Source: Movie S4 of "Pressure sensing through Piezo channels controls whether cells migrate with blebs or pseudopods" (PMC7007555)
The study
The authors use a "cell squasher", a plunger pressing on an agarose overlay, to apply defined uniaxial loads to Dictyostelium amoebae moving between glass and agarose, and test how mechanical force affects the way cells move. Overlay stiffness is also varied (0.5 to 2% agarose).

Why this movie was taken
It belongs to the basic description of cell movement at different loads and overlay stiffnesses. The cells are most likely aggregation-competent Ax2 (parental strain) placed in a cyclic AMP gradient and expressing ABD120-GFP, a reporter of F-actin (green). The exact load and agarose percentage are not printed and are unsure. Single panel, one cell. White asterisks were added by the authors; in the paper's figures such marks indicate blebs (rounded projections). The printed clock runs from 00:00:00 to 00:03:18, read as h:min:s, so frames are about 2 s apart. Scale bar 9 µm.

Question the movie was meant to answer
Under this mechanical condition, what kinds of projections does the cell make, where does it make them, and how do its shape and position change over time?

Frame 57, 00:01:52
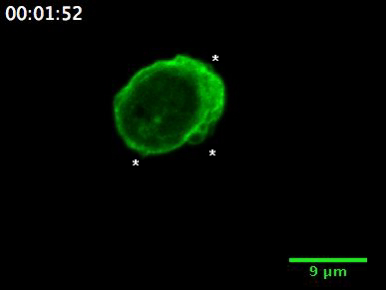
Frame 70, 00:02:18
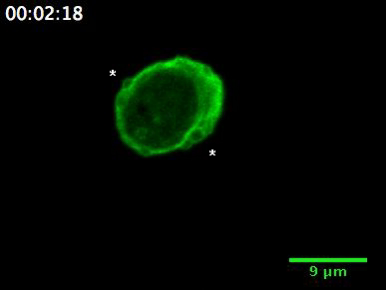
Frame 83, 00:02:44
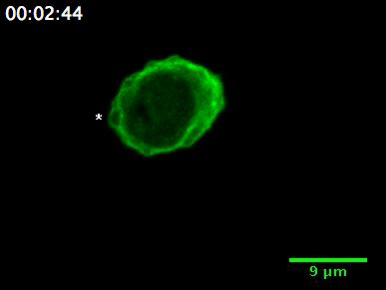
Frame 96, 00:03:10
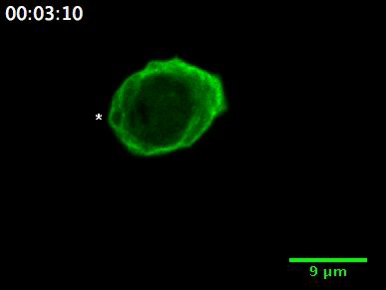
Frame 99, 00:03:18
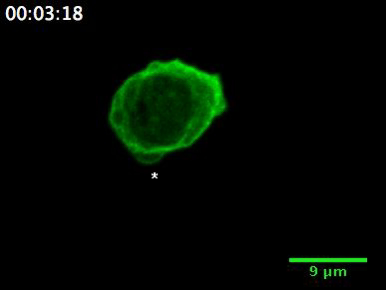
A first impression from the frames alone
Walls between neighbouring blebs vanish while the inner scar straightens and persists, as if tension protects it. Seen: separate rings at 02:18-02:24 become one long double-walled strip by about 02:42. The cross-walls disappear, while the inner wall becomes a nearly straight chord still visible at 03:18. That is roughly 90 s after the large bleb opened there at 01:48, longer than the approximately 50 s noted for another scar. Both wall types should have lost most membrane contact, so simple ageing of detached cortex does not explain why one goes and the other stays. Inference: a scar anchored at both ends and pulled by myosin could be stabilised by tension and act as a cable, while slack cross-walls disassemble. Alternatives: the cross-walls moved out of the optical section, or the two lines are the upper and lower contours of a sloping edge.

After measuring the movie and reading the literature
Bleb cross-walls fade before the old inner cortex
In two squashed amoebae, three of three actin walls between neighbouring blebs lost contrast before the brighter strip of old cortex behind them, but the strip was fading too, and nothing seen requires that tension protects it.

The decisive tests of tension - cutting the line, photobleaching, a z-stack, or a myosin label in this cell - cannot be run on these files. What follows is about appearance and order; the cause is untested.

When a Dictyostelium cell blebs, its membrane jumps outward and leaves the old cortex behind as an actin scar. In this movie, captioned as 1600 Pa under 0.5% agarose, several blebs crowd one flank. The reader saw their dividing walls vanish while the inner scar straightened and stayed, and proposed protection by tension.

The order is right. The inner line is a true scar: it stays where the cell edge had been when a bleb opens at frame 55. By frame 94, two of two cross-walls keep 8-15% of their contrast, while four of four stretches of the inner line keep 50-83%. In movie S3 one wall keeps 16% and the neighbouring strip 62% over nine frames. That makes three walls in two cells.

Other parts fail. The walls fade later than stated, around frames 88-94. The scar does not measurably straighten; the outer edge does. The scar is not stable: its main stretches halve in contrast by frames 92-98, while attached cortex brightens, so this is not bleaching.

The simplest reading is that walls start fainter. Absolute contrast losses are of similar size for walls and the main scar stretches, so the fainter structure reaches background first. In this cell the lumens also fill with signal, as in the authors' own scar plot; filling alone hides most of one wall, but little of the other. Measured as brightness above cytosol, walls fade no faster than the scar, though that measure includes lumen haze.

Some evidence goes against this reading. In S3 the lumen did not fill, yet the wall itself dimmed from 141 to 88, and two scar stretches in this cell lost less contrast than either wall. Faster turnover of bleb-side cortex therefore remains possible.

Tension is the weakest cause. The S3 strip apparently ends freely and shortens from that end while outlasting the wall, although its end might leave the optical plane. Published work associates myosin in scars with weakening.

The paper already reports lingering, 'slowly dissipating arcs' under load. Only the wall-versus-scar order was not found there. Absolute lifetimes are unsafe because clock and caption disagree fourfold.

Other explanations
1. Truly faster turnover of bleb-side cortex than of the original cortex, without tension (about 20%). For: 3 of 3 walls by contrast, and S3 without lumen filling. Against: unequal starting brightness; measure-dependent in this cell.
2. Tension-protected cable (about 5%). For: nearly straight line, slower contrast loss. Against: no straightening; in S3 the strip's visible length ends in the cytoplasm and shortens from 11.5 to 5.5 px (f9-26) while it outlasts the wall, so two-ended anchoring is not needed, unless that end leaves the optical plane; published data associate myosin build-up with scar weakening. Tension was not measured.
3. Walls leave the optical section (about 7%). For: single plane. Against: steady whole-cell mean and attached-edge width. Local tilt not excluded.
4. Two contours of a sloping edge (about 2%). Against: inner line continuous with pre-bleb edge.
5. Bleaching, cuts or saturation (about 1%). Against: checks.

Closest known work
Nearest: PMC7007555 (source, opened as listed): the same lingering scars under load and lumen filling; what is left as new is only the order of fading of side walls and inner scar within a bleb cluster.
PMC9037949 (passages opened): under-agarose Dictyostelium; myosin accumulates in the scar before its complete degradation and is proposed to aid disassembly, opposite in sign to tension protection; no cross-walls in passages read.
PMC12699424 (opened, abstract only): old cortex completely degraded; no wall comparison.
PMC5532237 and PMC10949937 (search abstracts only): bleb site geometry; fascin bundles slow cofilin disassembly in vitro, an untested alternative to tension.

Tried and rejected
Drift, gross focus change, bleaching and saturation rejected as causes. Straightening tested, not found. Lumen filling as the sole cause: explains most of W1, not W2, and not S3; my first draft leaned on it too much. The first draft also said excess over cytosol roughly halves; the matched measurement gives 0.55-0.65 kept in three of four inner stretches and 0.99 in the fourth. First profile analysis replaced by ridge tracking. Frame rate from centroid speed, inconclusive: S2 4.3 or 17 um/min, S3 1.4 or 5.7, S4 0.4 or 1.5. S7 could not be used to compare myosin in walls and scars.

